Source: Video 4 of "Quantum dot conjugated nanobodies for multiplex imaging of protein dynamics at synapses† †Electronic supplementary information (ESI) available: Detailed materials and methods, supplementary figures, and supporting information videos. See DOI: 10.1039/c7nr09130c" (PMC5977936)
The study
The authors couple quantum dots (QDs, bright photostable nanocrystals) to small anti-GFP or anti-RFP nanobodies and use them to track single tagged membrane proteins in HeLa cells, cultured rat neurons and rat brain slices.

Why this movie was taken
It is a representative single-particle track from living organotypic rat brain slices. Slices from postnatal day 7-10 rats were cultured for 7 days, transfected by gene gun with the GABAA receptor α2 subunit carrying an extracellular SEP tag (a GFP variant), cultured for 7 more days, then labelled with QD-nanobody and imaged by widefield microscopy (60x objective, 35-37 °C). Green is presumably α2-SEP; its bright clusters are taken as inhibitory synapses. Red is presumably the QD (605 nm emission) on a receptor. The cyan circle and line are presumably the tracking overlay: current position and path. Single panel, 200 frames; frame interval and scale are not given.

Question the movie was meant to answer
How does a single labelled GABAA receptor move over time in a brain slice, relative to the α2-SEP clusters?

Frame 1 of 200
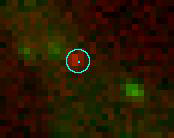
A neuron in this cultured brain slice is displaying α2-containing GABAA receptors, pentameric chloride channels that usually inhibit the cell when GABA opens them. In other work, these receptors diffuse in the plasma membrane and pause at inhibitory synapses, where α2 binds the gephyrin scaffold beneath the membrane. Because that binding is reversible, receptors exchange between synaptic and extrasynaptic membrane, and the number held at the synapse helps set inhibitory strength. SEP dims in acidic compartments, so its signal favours surface receptors. The nanobody reaches the tag from outside the cell, so the quantum dot should mark a receptor on the surface, at least when labelled. The experiment asks whether this receptor roams, is confined, or is captured by a cluster while moving through crowded tissue.

At the start the tracked receptor appears to be extrasynaptic. Its quantum dot lies about one width of the brightest cluster (the yardstick used below) from the centre of a faint α2-SEP cluster. Another weak cluster lies beyond that, and the brightest, presumably the most receptor-rich synapse, is more than three widths off on the other side. The authors' wider recording of the same site shows that the diffuse SEP here is a broad dendritic shaft giving off a side branch, with the bright cluster on the shaft's margin. That recording places the dot about two-thirds of a width differently against the SEP, so closeness to a cluster is uncertain by that much. The SEP is also a single still image, so it maps the synapses without following them. With no path yet drawn, mobility is still unknown.

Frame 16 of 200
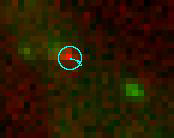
The receptor is mobile: after hovering in one small patch, it has moved toward the nearest faint α2-SEP cluster. Through frame 13 its path folds back over itself within about a third of a cluster width, a range in which slow diffusion, transient confinement and localisation error look alike. By frame 16 it has made an excursion of about the same length in one direction, which brings the quantum dot toward the cluster's edge. The still SEP image cannot rule out slice drift, but other quantum dots in the wider recording keep their places, so the receptor itself has moved.

Lateral diffusion in the membrane is the likely cause. The direction need not mean attraction: a random walk will bring a receptor to a synapse by chance, and gephyrin can hold it only once it arrives. The early hovering may reflect crowding or membrane-skeleton barriers outside the synapse, but that is a guess. Capture is not shown yet; it would require the receptor to linger at the cluster.

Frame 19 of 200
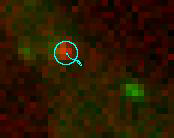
The receptor has moved further in the same general direction and now partly overlaps the near side of the faint α2-SEP cluster as displayed, so it may be entering or skirting a synapse. It advances about a third of a cluster width in a single step between frames 17 and 18, leaving its starting point a little under one width behind. It is most likely diffusing within its membrane.

Two successive steps the same way are common in a random walk and do not show directed transport. The tracked position repeats from 16 to 17 and from 18 to 19 although the images themselves change; these halts are too brief to indicate gephyrin binding. Overlap is also not proof of entry. Both signals are blurred over distances comparable to a synapse, the receptor could lie above or below it, and the wider recording's alignment would leave the dot about one width short of the cluster. Small, repeated movements confined to this site would support capture; continued travel would suggest passage.

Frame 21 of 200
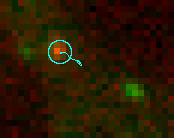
The receptor is now displayed over the faint α2-SEP cluster rather than at its edge. It barely moves from frame 19 to 20, then advances about a quarter of a cluster width by frame 21, ending a little more than one width from where it began. The SEP that flanked the quantum dot now merges with its signal.

The new step bends from the earlier heading and follows a near-pause, as expected if the receptor diffuses in the membrane with an uneven random walk. A step of this size gives no sign yet of the tighter confinement that gephyrin binding would produce, though a receptor can cross part of a synapse before binding. The mixed signal alone cannot prove synaptic entry, because blur blends neighbouring signals and the wider recording's alignment would put the dot nearer the cluster's edge. Whether the receptor settles here or continues toward the weak cluster beyond remains open.

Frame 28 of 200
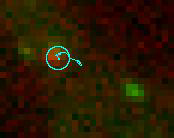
The receptor has stopped advancing and now lingers, as transient capture by gephyrin would predict, though binding is not yet established. From frame 21 to 28 its position wanders within about a third of a cluster width: it slips further from its start around frame 26, then turns aside and partly back, making no run toward the weak α2-SEP cluster beyond.

This patch is no tighter than the one where the receptor hovered at the start, apparently outside a synapse, so crowding, membrane barriers or chance could also hold it here.

The quantum dot dims to little more than half at frame 23, stays weak to 25 and is bright again by 26. Neighbouring dots keep their brightness, so this is probably blinking, a common property of single dots, rather than a focus change. The receptor stays within about one cluster width of the faint cluster's centre on either alignment of the two signals by frame 28, so contact with a small synapse is plausible but unproven.

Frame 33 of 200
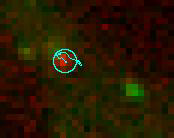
The receptor has left the patch where it was lingering and is moving back toward its starting side, so any hold there was transient. It barely moves through frame 30, then drifts away over 31 and 32 and takes its largest step, about a quarter of a cluster width, by frame 33. It is now a little under half a width from its frame 28 position. The return runs beside the outbound path rather than along it, which fits membrane diffusion better than directed transport.

The move carries the quantum dot off the faint α2-SEP cluster on either alignment of the two signals, so the receptor has at least moved away from this possible synapse. Whether it had been inside one remains uncertain.

Brief, reversible gephyrin binding followed by release could explain the pause and departure, but so could a chance reversal or an escape from a crowded patch. The receptor remains close enough to return.

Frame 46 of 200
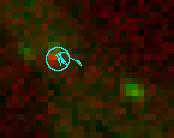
The receptor is staying near the faint α2-SEP cluster, wandering beside it without leaving or settling tightly. It stops retreating by frame 37, is displaced away from the cluster's flank by frame 44, and by frame 46 has swung back almost to its frame 28 position. My frame 33 reading of a departure was too strong, since that move now looks like part of wandering within a larger patch.

The quantum dot goes nearly dark at 39 and 40 and has recovered by 42 while neighbouring dots stay lit, so this is another blink. The apparent jump toward the SEP signal at 39 is therefore an unreliable localisation.

Partial confinement by crowding or membrane barriers, or repeated weak gephyrin contacts, could produce this folded path, as could slow free diffusion with localisation error. Stable scaffold binding should give a tighter path.

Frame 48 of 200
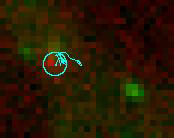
The receptor is still mobile and widening its patch, which argues against stable gephyrin binding at this moment. It holds position from frame 46 to 47, then steps about a third of a cluster width by frame 48, onto a flank its path had barely touched. The quantum dot's brightest part shifts with the tracked position, so the step is probably real, although localisation error could account for part of it.

The move carries the receptor away from the faint α2-SEP cluster, and no nearer in any meaningful way to the weak cluster beyond.

Slow or loosely hindered membrane diffusion beside a possible synapse fits best. A single step cannot separate release from a weak scaffold contact from ordinary random wandering, and a return would support partial confinement.

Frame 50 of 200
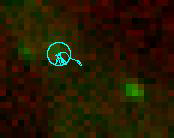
The receptor is temporarily lost from view, so its behaviour over these two frames is unknown. Its quantum dot is bright at frame 48, falls to less than half at 49 and is dark at 50. Neighbouring dots stay lit, so this is not a loss of focus across the slice and is most likely another blink; detachment of the dot cannot yet be excluded. Endocytosis is an unlikely cause, because a receptor taken inside would usually keep a visible dot.

The tracked position moves more than half a cluster width toward the faint α2-SEP cluster just as the dot fades, then stays there. The same happened at frame 39, so this is probably the tracker settling on residual background or SEP bleed-through. It should not count as the receptor's return to a synapse.

Where the dot reappears will show whether the receptor stayed in its patch.

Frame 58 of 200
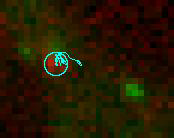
The receptor is still on the neuron and still in its patch. The quantum dot is visible again by frame 51, so the dark spell was almost certainly a blink rather than detachment. From frame 51 to 57 its signal stays fairly weak, and it mostly lies within about half a cluster width of the faint α2-SEP cluster's centre, whichever alignment of the two signals is used. This is the better evidence so far for contact with a possible small synapse. By frame 58 the dot is brighter and the receptor has stepped about a quarter of a width away from the cluster, onto a flank it had already visited.

This return supports loose confinement more than free roaming, though slow diffusion could still look the same. Crowding, membrane-skeleton barriers or brief gephyrin contacts could each keep the receptor nearby, but repeated excursions to the edge argue against firm scaffold anchoring.

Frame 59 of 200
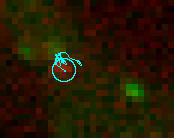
The receptor has stepped out of the patch where it had been wandering, which weakens the case for loose confinement and argues against firm gephyrin anchoring at this moment. Between frames 58 and 59 it moves more than half a cluster width, its longest step so far with the quantum dot visible, onto membrane its path had not reached. The step leads away from the faint α2-SEP cluster on either alignment of the two signals.

The dot is slightly dimmer and its signal more spread out, so the step's length is uncertain. Still, the signal shifts with the tracked position, and the move is away from SEP, unlike the false jumps toward it when the dot went dark. Membrane diffusion, perhaps past a leaky barrier or after a weak scaffold contact ends, would explain it. One step cannot distinguish escape from a brief excursion, and the brightest cluster remains far away.

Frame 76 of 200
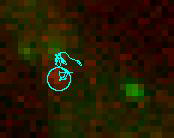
The receptor has escaped its old patch and now wanders over new membrane, so the step at frame 59 was more than a brief excursion. Its path stays clear of the old tangle through frame 76, with the new positions centred about one cluster width from the old ones, farther from the faint α2-SEP cluster. Diffusion in the membrane of the dendritic shaft explains this well.

Within the new area the receptor swings back and forth over a third to two-thirds of a width, looping back from about frame 67 to 70 and again by 76. Some of the side-to-side motion, especially around frame 62, may be localisation error while the quantum dot's signal is spread out.

No distinct SEP cluster sits here, yet the receptor lingers much as before, so such wandering does not require gephyrin capture. Membrane-skeleton barriers or crowding could produce temporary compartments with occasional hops between them, but an ordinary random walk could also leave such clumps. It has made no real approach to the bright, presumed synapse.

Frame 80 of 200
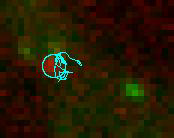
The receptor has come back to the edge of the patch it left around frame 59, so my frame 76 reading of an escape was too strong. It shifts by less than a sixth of a cluster width through frame 78, moves over a quarter of a width by 79, then makes a step of more than half a width by 80. The quantum dot stays visible and its bright signal moves the same way, so this is not one of the false jumps seen when the dot went dark.

The return brings the receptor nearer the faint α2-SEP cluster without reaching its centre, on either alignment of the two signals. Membrane diffusion explains this best: any barrier between the two areas can be crossed in both directions, or there is no barrier and the receptor is retracing ground by chance. Gephyrin could hold it only if it meets the scaffold, and a stay longer and tighter than before would be needed to suggest that.

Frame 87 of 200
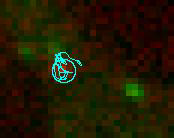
The receptor is shuttling between neighbouring stretches of membrane rather than settling beside the faint α2-SEP cluster. Through frame 83 it wanders along the outer flank it reached at 80, moving about a third of a cluster width out and back. By 85 it has recrossed its own path, and by 87 it lies near the area it explored from about frame 59 to 76, roughly two-thirds of a width from its frame 80 position.

The swing toward the SEP cluster at 86 is doubtful because the quantum dot is dim there, as in earlier false jumps. The dot is clearer again at 87, which supports the net crossing.

This second crossing weakens the idea of two separate compartments. Leaky membrane-skeleton barriers remain possible, but diffusion within one small region of the dendrite's membrane explains the path as well. The stay near the SEP was too brief and too mobile to suggest gephyrin anchoring.

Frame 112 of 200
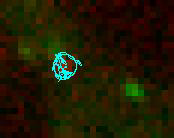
The receptor is staying in the outer area it had rejoined by frame 87, moving around within about two-thirds of a cluster width rather than travelling onward. It goes further from the faint α2-SEP cluster by frame 91, wanders off and is back at the same tracked position at 95, crosses back by almost half a width at 99, and by 112 has turned partly toward the old patch. The path mostly thickens existing loops.

The apparent halt at 95 and 96 is no evidence for binding, because the quantum dot is dim and the tracker simply holds its place. The same is true from 107 to 109: the dot blinks off at 107 and 108, and is only partly back by 112.

This long stay where no distinct SEP cluster is seen shows that lingering needs no synaptic capture. Membrane-skeleton barriers, crowding or the shape of the membrane could slow the receptor, but a free random walk with this receptor's usual steps would often stay as local, so hindrance is not established.

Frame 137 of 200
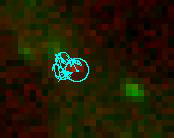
The receptor has left its long-occupied outer area and drifted back to where the track began, so whatever held it there was leaky or only chance. It moves outward in small steps, and by 125 to 129, with the quantum dot at its brightest, it lies over the small loop left by its early hovering. By 137 it is about two-thirds of a cluster width from its frame 112 position.

This round trip fits reversible membrane diffusion within one connected region of the dendritic shaft, with no stable gephyrin capture. It further weakens the idea of a lasting barrier, though barriers crossed only occasionally remain possible.

A spur toward the outer area appears in the path by 133, but the dot is dim then, and at 137 its signal is spread unevenly, so those last moves are uncertain. The receptor is now slightly nearer the bright, presumed synapse, but still more than three cluster widths away, too far to suggest capture.

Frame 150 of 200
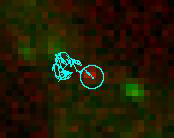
The receptor has left the membrane it spent most of the movie exploring and is heading onto new ground, toward the brightest α2-SEP cluster. After a step out and back at 138, it shifts about a third of a cluster width by 141, lingers with only small moves through 148, then steps almost half a width further by 150. It ends nearly one width from its frame 137 position and more than two from the presumed synapse. The quantum dot is bright for much of this run and its signal advances with the track, and neighbouring dots do not shift with it, so the receptor itself has moved.

My frame 137 idea of a round trip within one region was too narrow: nothing confined the receptor there permanently. The run keeps roughly to the long axis of the dendritic shaft. In cultured neurons, GABAA receptors also move farther along a dendrite than across it (PMC5500312), so the membrane's elongated shape may guide this path, although a random walk can make such a run by chance. Gephyrin cannot attract a receptor from this distance, so capture would require the receptor to reach the cluster and stay.

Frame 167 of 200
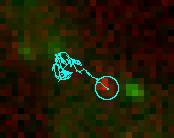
The receptor halts in extrasynaptic membrane and then resumes its travel toward the brightest α2-SEP cluster. It advances by frame 151, then stays within roughly a tenth of a cluster width until about 163, the tightest stop so far. The quantum dot is bright throughout, so neither a blink nor a frozen localisation explains it. A uniform random walk with this receptor's usual steps would rarely stand so still for so long. It was therefore probably held or slowed for a while, by crowding, a membrane-skeleton barrier or a brief binding partner.

No distinct SEP cluster lies here. In other work, gephyrin also slows α2 receptors outside synapses (PMC5780843), so a small extrasynaptic scaffold is one possibility, but gephyrin is not labelled.

The receptor moves off again by 164 and covers another half width by 167, with the dot's signal advancing alongside the track. It ends one to one and a half widths from the cluster's centre. Release followed by diffusion along the shaft explains this; directed transport is not shown.

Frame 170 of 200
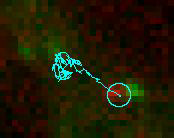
The receptor has reached the near side of the brightest α2-SEP cluster, in perisynaptic membrane or the synapse's edge, still moving freely enough that no gephyrin capture is evident. Its steps lengthen from about a sixth of a cluster width at frame 168 to more than a third by 170, adding about three-quarters of a width in total. As displayed, the quantum dot is still about one width from the cluster's centre. In the wider recording's alignment it is less than half a width away and already overlaps the SEP.

The run follows the margin of the dendritic shaft where the side branch leaves, so the shape of the dendrite may have kept the path narrow. Chance remains an adequate explanation and directed transport is not shown. The displayed heading points slightly to one side of the centre, but that offset is no larger than the uncertainty in aligning the two signals. Blurring also makes contact uncertain; tight lingering would favour capture.

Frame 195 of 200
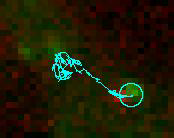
The receptor reaches the presumed synapse, backs out and returns, so it is visiting by back-and-forth diffusion, and nothing yet shows that gephyrin has captured it firmly. It falls back slightly by frame 174, overlaps the α2-SEP cluster at 178 and 179, then by 183 has retreated by two-thirds to one cluster width. It hovers just outside through 191 and by 195 makes its closest approach so far.

The retreat after first contact argues against firm binding then, though a brief, weak contact is possible. The reversals also weaken directed transport as an explanation for the earlier straight run. The new path is a narrow streak along much the same line, as expected if the shaft's margin guides diffusion. The receptor now stays within about one width of the cluster once the wider recording's alignment is applied, so it is exploring the synapse and its surroundings rather than travelling on.

Entry at 195 depends on alignment. As displayed, the quantum dot's signal remains at the cluster's near edge while the tracked position leans further in, perhaps pulled by SEP bleed-through. In the wider recording the dot lies over the cluster itself. Staying tightly there would favour capture.

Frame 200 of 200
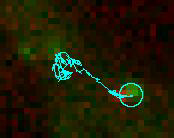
The receptor ends the movie lingering at the presumed synapse, where gephyrin binding is plausible but not shown. From frame 195 to 200 the tracked position rocks by about a quarter of a cluster width with almost no net movement, and it makes no new retreat like the one by 183.

As displayed, the quantum dot's brightest part stays at the α2-SEP cluster's near edge, and the tracked position leans over the cluster mainly when the dot is dim, at 195 and 200. In the wider recording of the same dendrite, where the two signals are aligned differently and dots fit the dendrites better, this receptor lies over the cluster throughout. Synaptic residence is therefore the likelier reading. The authors also describe the track as showing confinement inside a synapse. Still, it hovered this tightly at the start outside a cluster, and a free random walk would often stay this local for so few frames.

Overall, the receptor explores extrasynaptic membrane, then moves along the dendrite to a bright cluster, as lateral diffusion would allow. The movie ends before it can show whether the receptor is held or passes through.

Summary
The neuron carries α2-containing GABAA receptors in its surface membrane. In other work, these receptors diffuse laterally and pause where gephyrin binds them at inhibitory synapses. Here one quantum-dot-labelled receptor behaves as a mobile membrane protein on a broad dendritic shaft near a branch point. It hovers beside a faint α2-SEP cluster through frame 13, approaches or overlaps it by 21 and wanders there until 58. From 59 to about 129 it explores adjacent membrane without a distinct cluster, returning briefly toward the old patch around 80 and reaching its starting area by 125–129. Between about 137 and 170 it runs along the shaft to the brightest cluster, which began more than three cluster widths away, with a very still halt from 151 to 163. It overlaps that cluster at 178–179, retreats by 183, and returns to linger there from about 192 to 200. Lateral diffusion with occasional holding explains this best: over the whole track, squared displacement grows almost in proportion to time over short intervals. Dark spells at 39–40, 50 and 107–108 are blinks, since neighbouring dots stay lit, so positions then are unreliable.

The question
The movie answers this partly. The receptor alternates between local wandering and longer displacement. The SEP layer is one still image, so it cannot itself exclude drift; other quantum dots in the authors' wider recording of the same dendrite keep their places, which does. Frames 1, 33 and 59 show the receptor near, then moving away from, the faint cluster; frame 137 shows the compact tangle; frames 150–170 show the run. Frames 178, 183 and 195–200 show contact, retreat and return. The two recordings place the dot about two-thirds of a cluster width apart against the same SEP image, and dots in the wider one fit the dendrites better. There, the final stay lies over the bright cluster; in this movie it lies at the near edge. Residence at the synapse is therefore likely, in keeping with the authors' description of confinement inside a synapse, but gephyrin binding is not shown and the stay is short. Without a scale or frame interval, no diffusion coefficient can be given, and one track cannot represent the population.

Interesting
First, the receptor stands almost still from 151 to 163 where no distinct cluster is seen. A uniform random walk would rarely do this, so it was probably held. Gephyrin can slow α2 receptors outside synapses (PMC5780843), but crowding or a skeleton barrier could do the same. My confidence in the halt is high, in its cause low. Labelled gephyrin and actin disruption would separate these.

Second, the path changes from a broad tangle to a narrow streak after about 137, roughly along the shaft. The dendrite does not narrow to a thin process here, but its margin beside the branch point could guide the receptor. In cultured neurons GABAA receptors move farther along dendrites than across them, and some pass between neighbouring synapses (PMC5500312). Chance can also give such a run. Many tracks with a membrane fill and three-dimensional tracking would test it.

Third, the receptor retreats from the bright cluster between 178 and 183 before returning. Arrival may not guarantee capture, or the dot's size may hinder entry to the cleft. The retreat is fairly secure, the cause uncertain. A gephyrin-binding mutant and smaller dye-labelled nanobodies would separate these possibilities.

